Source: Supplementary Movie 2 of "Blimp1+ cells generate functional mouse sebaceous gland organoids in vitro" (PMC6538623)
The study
The authors sort cells carrying a Blimp1-YFP reporter from the skin of adult mice, expand them in culture, grow them in Matrigel with growth factors as three-dimensional organoids, and compare these with the sebaceous gland, the lipid-secreting gland of the skin.

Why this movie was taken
It is part of the basic description of untreated organoids, to follow cell behaviour in real time. The cells were infected with a virus encoding H2B-GFP, which labels nuclei (green); they also come from the YFP reporter line. One 7-day-old organoid is filmed by light-sheet microscopy over 24 h, in a single panel. Coloured dots are overlaid tracking marks for two followed cells and any progeny. Colour bars are labelled Generation (0 to 1) and Time; it is not stated which sets the dot colour. The printed clock runs only from 0:00:00 to 0:01:35 over 96 frames, so it does not appear to show real time; if the frames evenly span 24 h, they are about 15 min apart. Scale bar 10 µm.

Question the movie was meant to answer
Do cells in the organoid move or divide over a day, and if so, where and in which direction?

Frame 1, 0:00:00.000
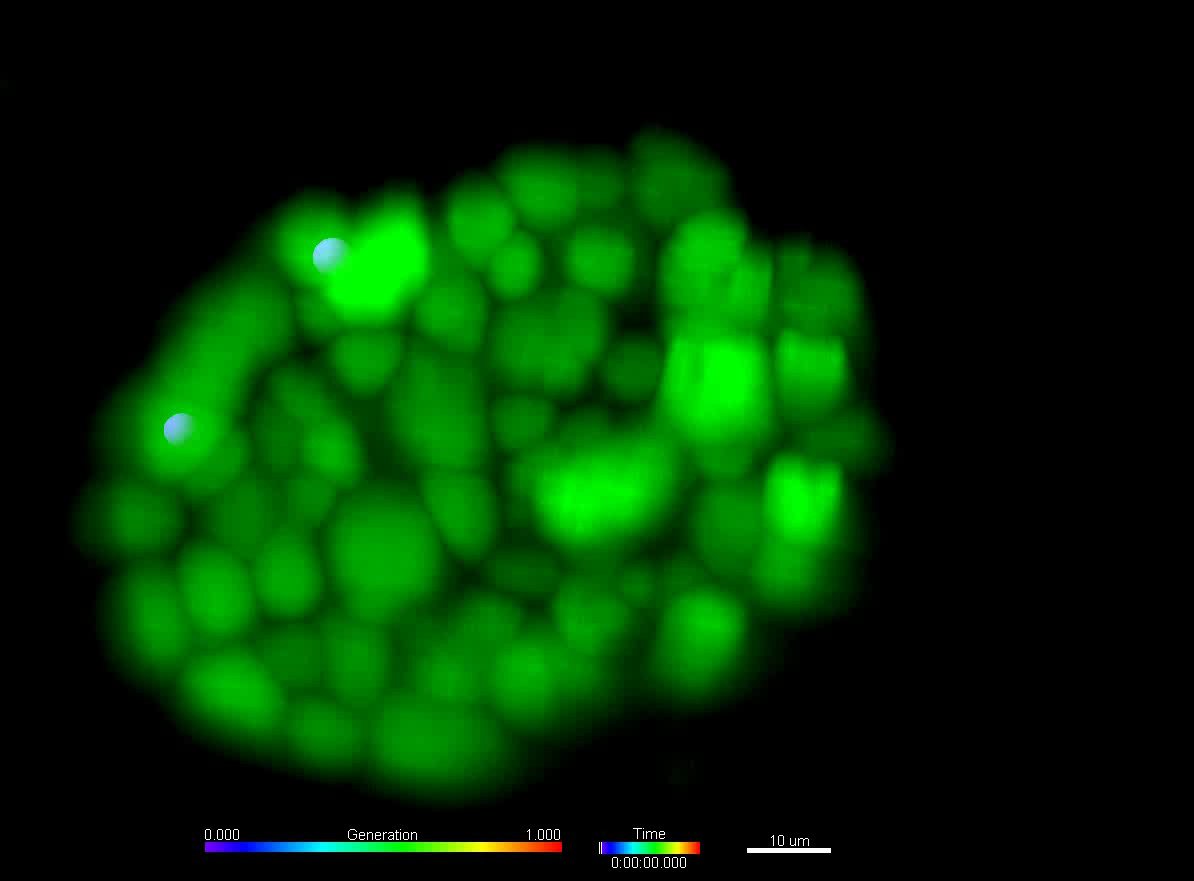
This organoid is a compact ball of skin epithelial cells, roughly 95 by 80 µm, grown for 7 days from the sorted Blimp1 reporter lineage. In the sebaceous gland it is compared with, cells divide in the outer, basal layer against the basement membrane. Their progeny move inward, enlarge, fill with lipid and finally burst to release sebum, so the gland survives only by replacing lost cells. Matrigel and growth factors probably supply similar basal cues here. The movie tests whether the organoid keeps that turnover: whether cells divide, where, and whether daughters stay at the rim or move inward.

At the start, the organoid is already multilayered, with H2B-GFP nuclei about 8–12 µm across packed both along the rim and through the interior. The few very bright nuclei most likely received more virus or overlap in depth; brightness alone does not mark mitosis, and I see no clear metaphase plate or separating chromosomes. Dim gaps between nuclei could be cytoplasm, lipid or small cavities, since no membrane or lipid marker is shown, and YFP may add some haze. Both tracked cells sit in the outer layer, about 27 µm apart, where sebaceous-type progenitors would be expected, but position does not prove that identity.

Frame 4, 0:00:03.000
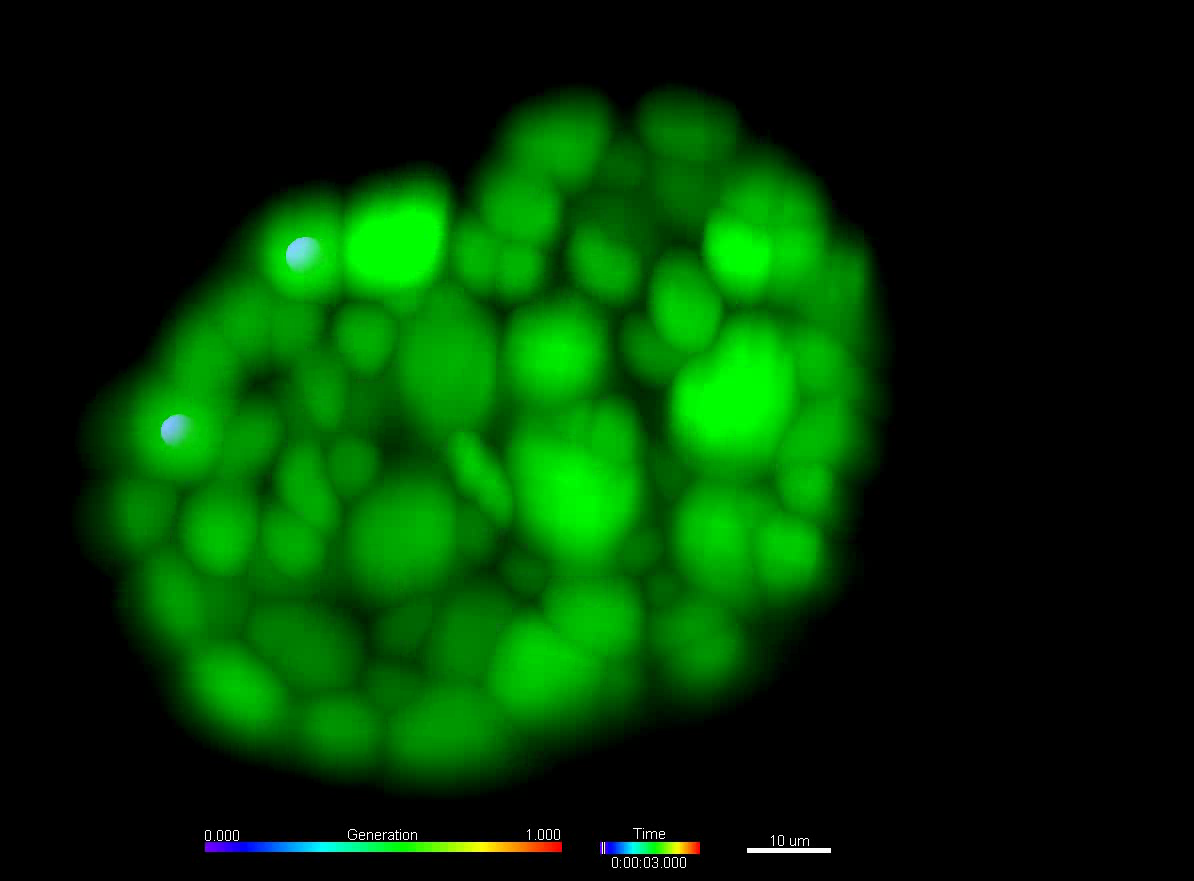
Cells in this organoid are mobile, and one interior cell may be entering division. Between the two larger nuclei at the organoid's centre, a smooth oval nucleus has become a narrow, brighter bar of H2B-GFP, about 13 by 4 µm, at the latest time point. That abrupt narrowing fits chromatin condensing into a metaphase plate seen edge-on, although a nucleus squeezed by its neighbours or a dying cell could look similar. Separation into two sets would settle it, and its depth is uncertain.

In the outer layer, the upper tracked cell shifts about 3 µm along the rim and away from its bright neighbour, so their nuclei now lie side by side; the lower one ends almost where it began. Neither has divided. Nuclei on the opposite flank rearrange more and the rim there bulges outward, over about 45 min if frames are evenly spaced. This could be cells exchanging neighbours, but partial rotation or settling of the organoid could contribute.

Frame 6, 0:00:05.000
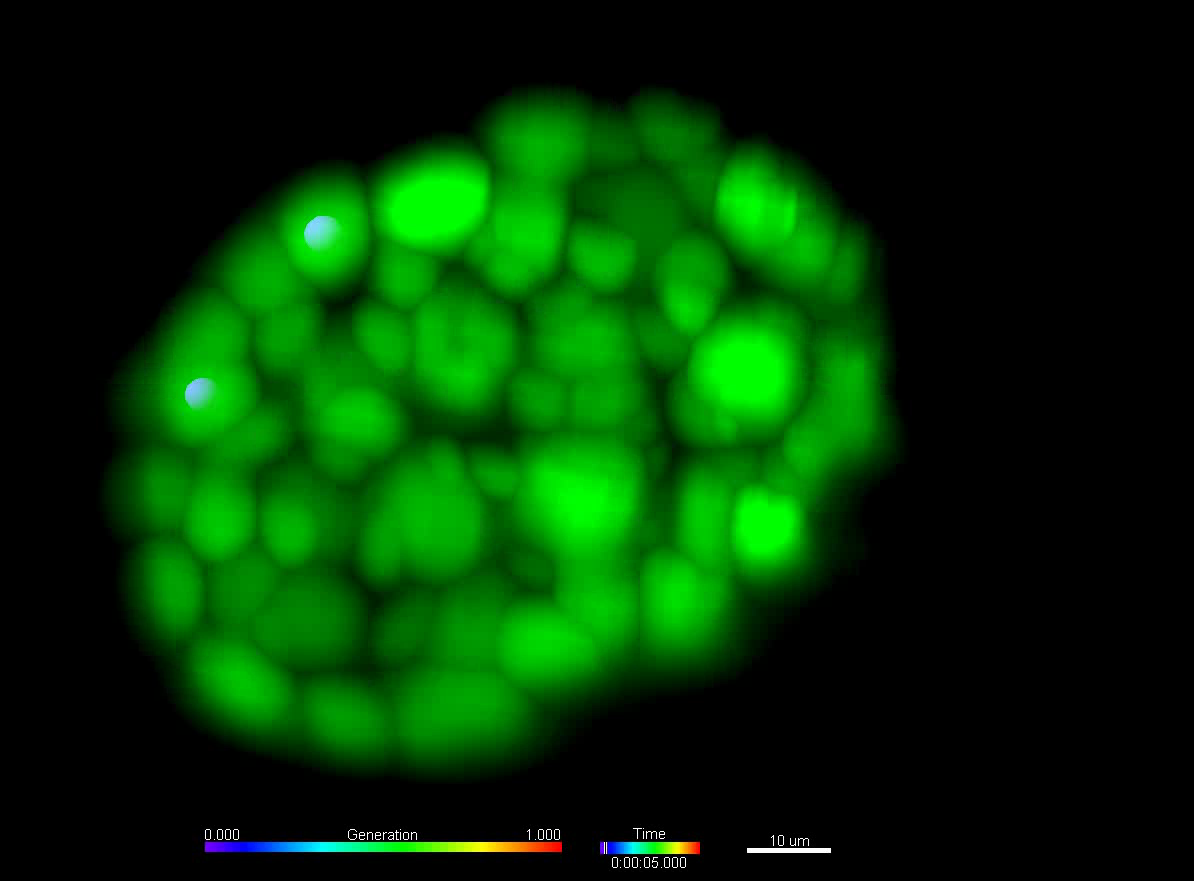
The outer-layer cells on the tracked flank now move along the rim together. The upper tracked cell advances about 3 µm, the lower about 5 µm and their bright neighbour about 7 µm, narrowing the cleft ahead. Roughly 2 µm of this is a shift shared by most of the organoid, so the rim's own advance is modest, 1–3 µm for the tracked cells. Both stay undivided in the outer layer. Cells at the base barely shift and an indentation forms on the far flank, so rigid rotation alone cannot explain this. Cells probably slide past one another as the epithelium deforms, though partial rolling may add to it.

The suspected metaphase plate in the interior remains unresolved. One time step after the bar, a small, compact, bright oval of H2B-GFP lies near its place, as a newly separated chromatin set would, but I see no equally bright partner and the oval then dims. Division with the sister hidden behind a larger nucleus is possible; a squeezed nucleus, a dying cell or one leaving the optical depth fits as well. On the far flank, one outer nucleus becomes brighter and more compact, possibly condensing for mitosis, but overlap could do the same.

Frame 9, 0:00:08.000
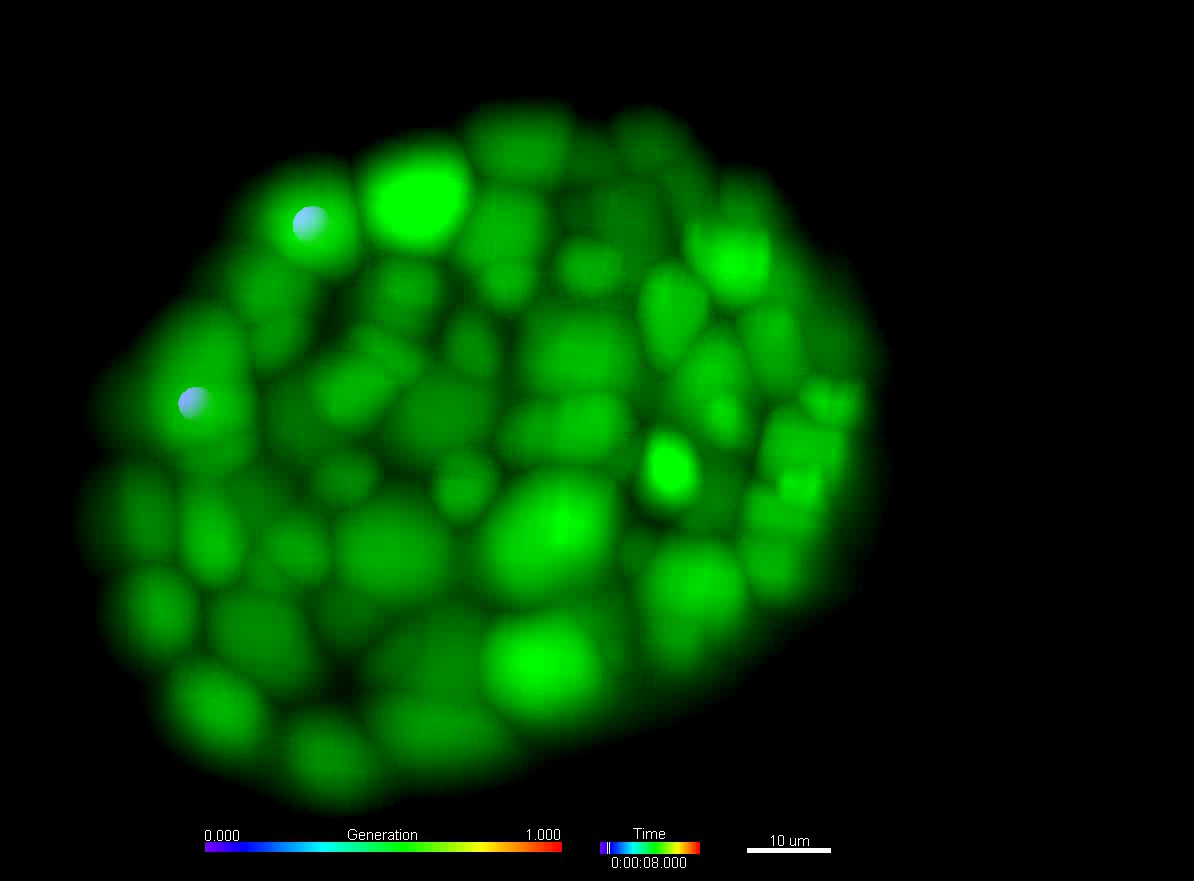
The organoid's far flank is reorganising much faster than the side carrying the tracked cells. The outer indentation there fills in, and the large, bright nucleus just inside the rim is lost within one time step, replaced by dimmer nuclei. Cells are probably rearranging in three dimensions, including movement in depth, although rolling of this flank could also contribute.

The suspected condensing nucleus on that flank disappears without a visible metaphase plate. Two bright nuclei then lie stacked along the rim near its former position. They could be daughters of a division along the outer layer, but the break in continuity fits displaced neighbours just as well. At the end, a compact, bright nucleus about 6–8 µm across appears deeper inside; its chromatin may be condensed for mitosis or cell death, or it may have come from another depth.

The tracked cells remain undivided in the outer layer. Each moves less than 2 µm and they drift slightly apart, while central and base cells shift about 4–5 µm toward the base. The tracked rim is therefore lagging behind the tissue beneath it, so outer and inner cells are shearing past each other even though the rim itself looks nearly still.

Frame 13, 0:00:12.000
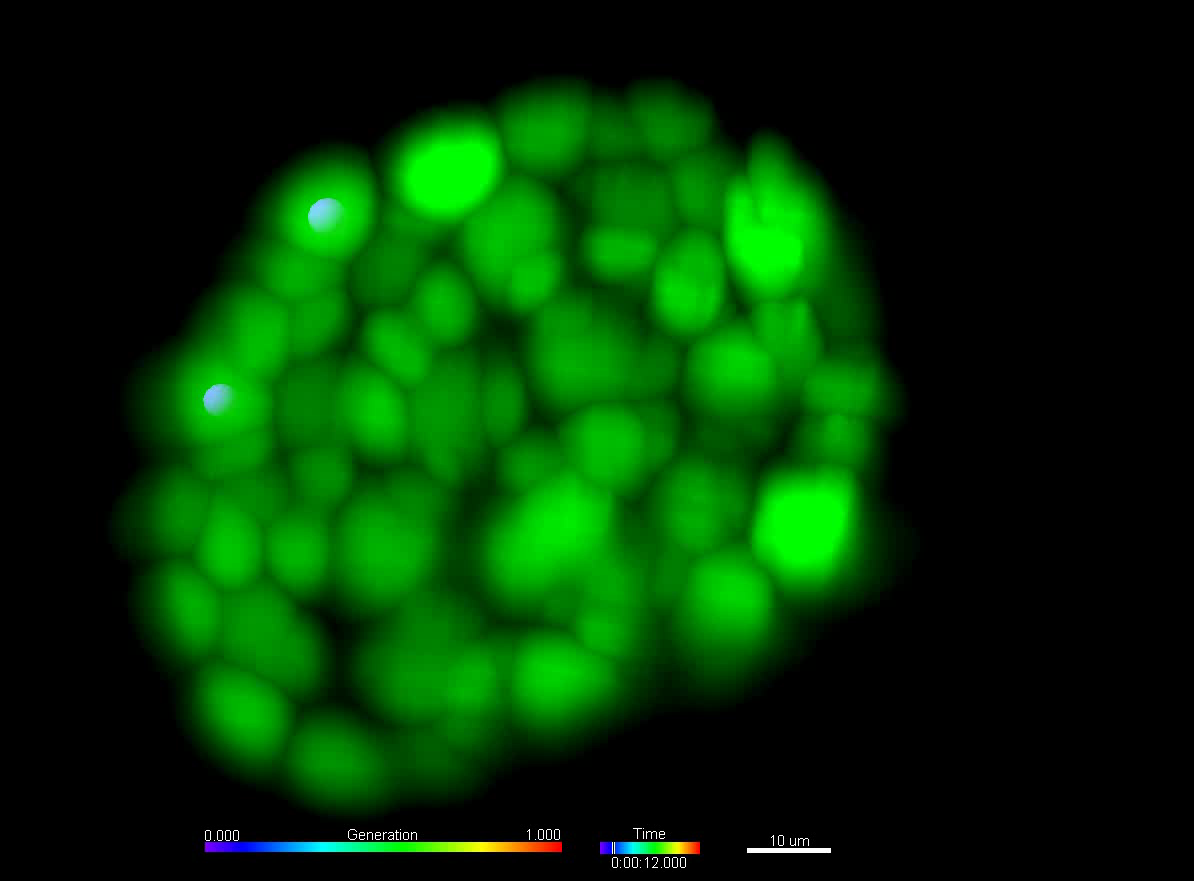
The far flank keeps exchanging cells while the tracked side deforms more gently. At the outer edge of that flank, a nucleus flattens into a bright bar, then within one time step a large, bright nucleus about 12–13 µm across sits there. A metaphase plate turning from edge-on to face-on could produce this, but so could a bright nucleus arriving from another depth. No separated chromatin sets appear, so I would not call it a division.

The compact bright nucleus deeper inside vanishes in a single step, leaving two small, dimmer nuclei close to its position. They may be daughters decondensing after mitosis, but anaphase is not seen and neighbours could simply have come into view.

The tracked cells, still undivided and in the outer layer, move about 2–3 µm in the same general direction and keep their roughly 25 µm spacing. Their bright neighbour moves about 5 µm, reopening a small gap, while the central nuclei hardly shift. The outer layer is therefore probably sliding or deforming around the core, rather than the whole organoid simply drifting.

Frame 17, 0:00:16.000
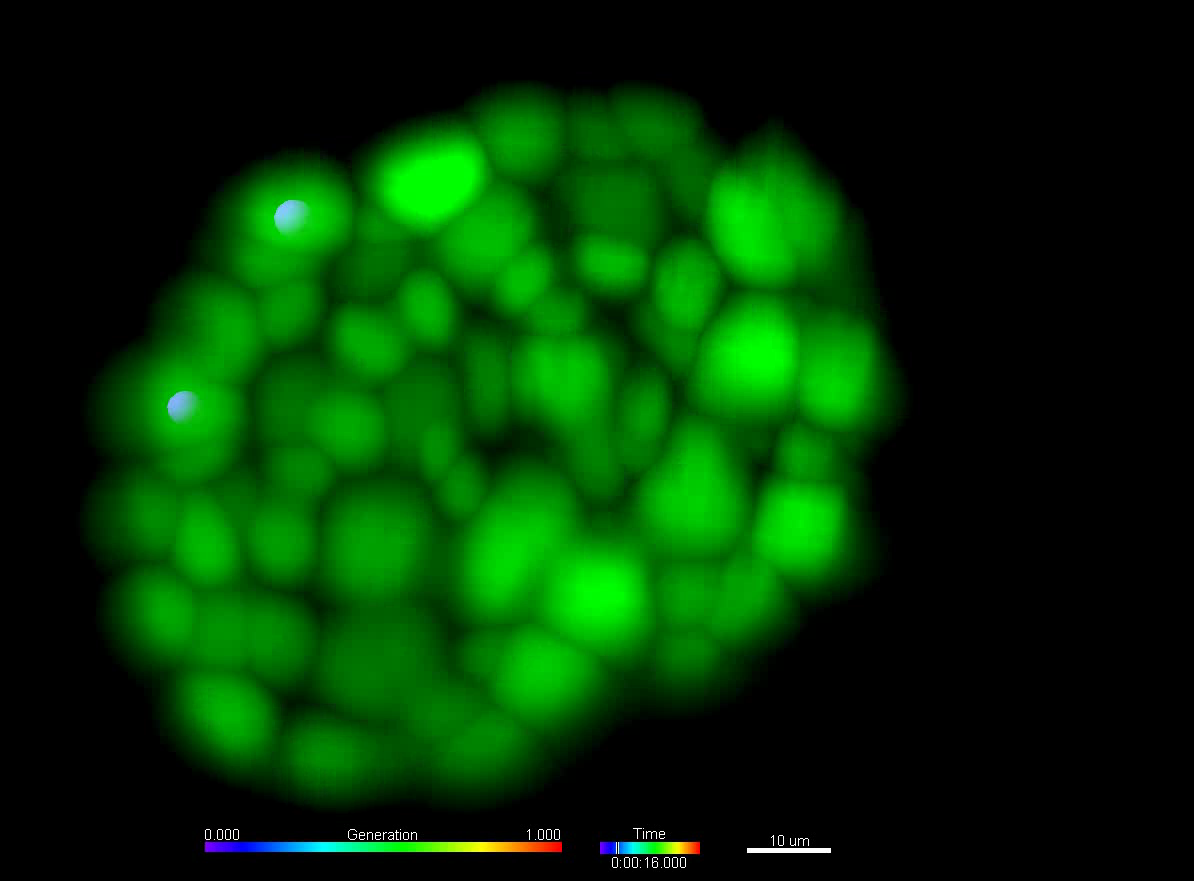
The organoid still shows cell movement but no convincing division. The tracked cells remain single and in the outer layer, moving about 4 µm outward toward their flank, about half of it in the last step. Many central nuclei shift the same way by 2–4 µm, while the base and the opposite rim shift only about 1–2 µm. This weakens my earlier idea of outer cells sliding around a static core; the tracked side is probably bulging outward as a unit, with some organoid rotation possible.

The far flank remains the most mobile. Its large, bright rim nucleus dims but stays in place without splitting, which argues against the metaphase plate I suggested. Just inside it, another nucleus broadens to about 15 µm and brightens, then becomes a dimmer pear shape without two chromatin sets separating. Further up this flank, a bright nucleus about 12 µm across appears in one step and persists, as expected if cells move in depth. Small dark gaps open between core nuclei, but nuclear labelling cannot distinguish a cavity from cytoplasm or lipid.

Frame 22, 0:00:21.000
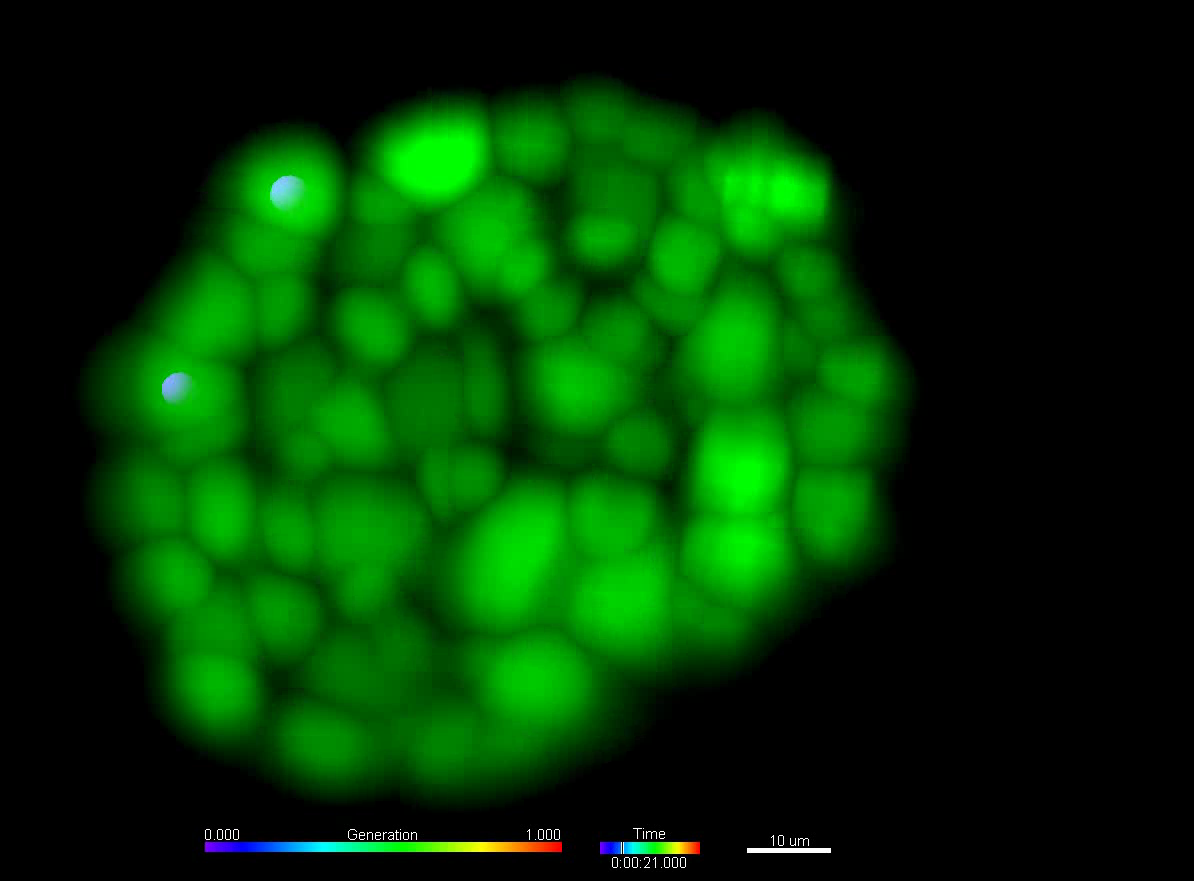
The organoid's outer layer keeps creeping along the tracked flank, and the core offers one new but weak division candidate. Both tracked cells remain single and at the rim. They advance about 2–3 µm, together with the bright neighbour (about 3 µm) and rim cells nearer the base (up to about 4 µm). Nearby core nuclei shift less and the large central nucleus hardly moves, so this looks more like tissue shear than the unit bulging I suggested before.

In the core toward the far flank, one oval nucleus becomes two-lobed, then two nuclei of unequal size about 9–10 µm apart persist to the end. Division could produce this, but no condensed plate precedes it, so a neighbour emerging from another depth is at least as likely.

On the far flank, two bright, stacked nuclei appear in the last step. Each is already about 10–12 µm across, large for newborn daughters. Rim nuclei there brighten and dim without splitting, and striped, straight-cut edges make brightness an unreliable sign of mitosis.

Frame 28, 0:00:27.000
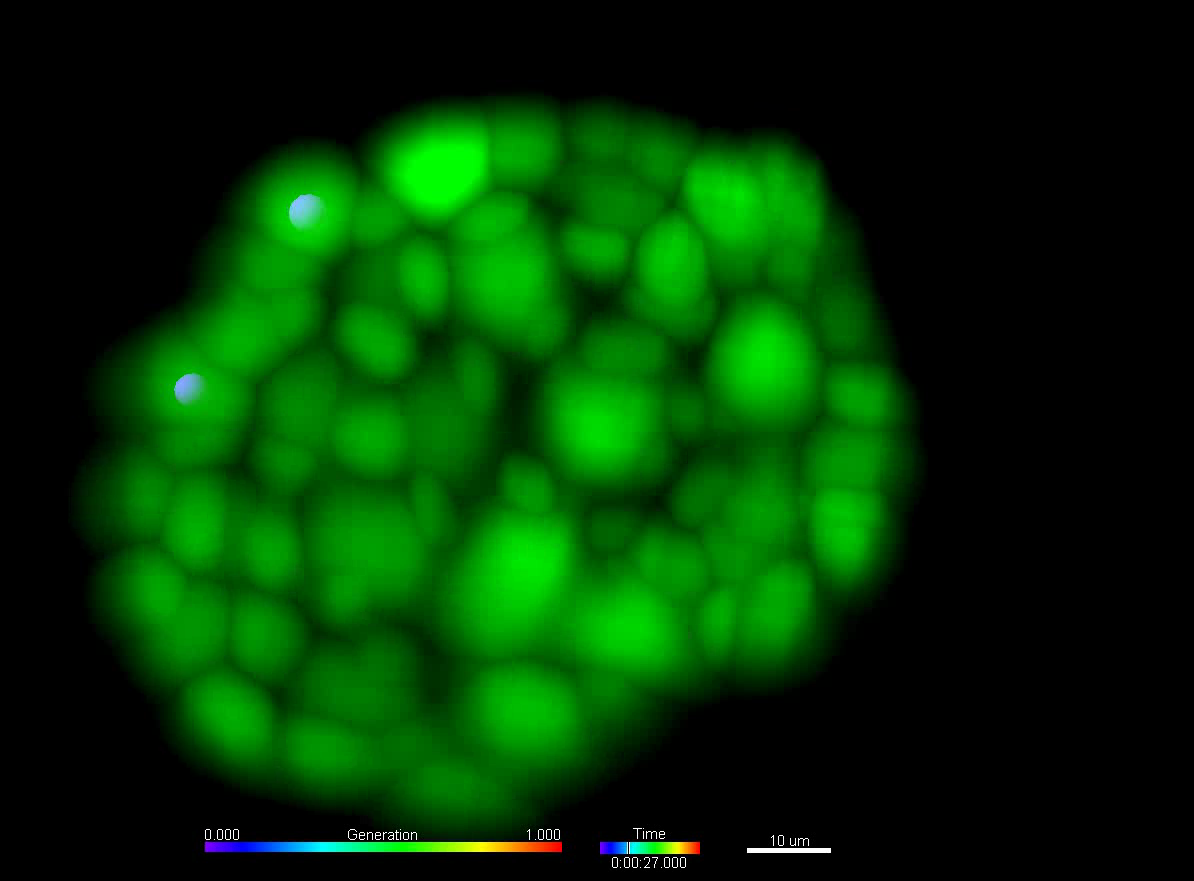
The organoid is still rearranging, and its latest division candidates do not hold up. In the core, the larger nucleus of the unequal pair swells into view in the last step, about 13 µm across, and covers the place of its smaller partner. Sister nuclei would be expected to stay distinct, so two cells passing at different depths now seems more likely. The two stacked nuclei on the far flank dim into a cluster of smaller, overlapping ones. A nearby nucleus flares for one time step and then fades without splitting. The elongated nucleus above them rounds up but stays single, with no visible plate.

Both tracked cells remain undivided. The upper one moves about 3 µm toward the core and the lower about 1.5 µm, but many core and base nuclei shift 2–4 µm toward the base too. This is probably partly whole-organoid drift or rotation, rather than entry into the interior, and both still sit in the outer layer. The far flank bulges beside a deepening cleft near the base, so the tissue is also deforming locally.

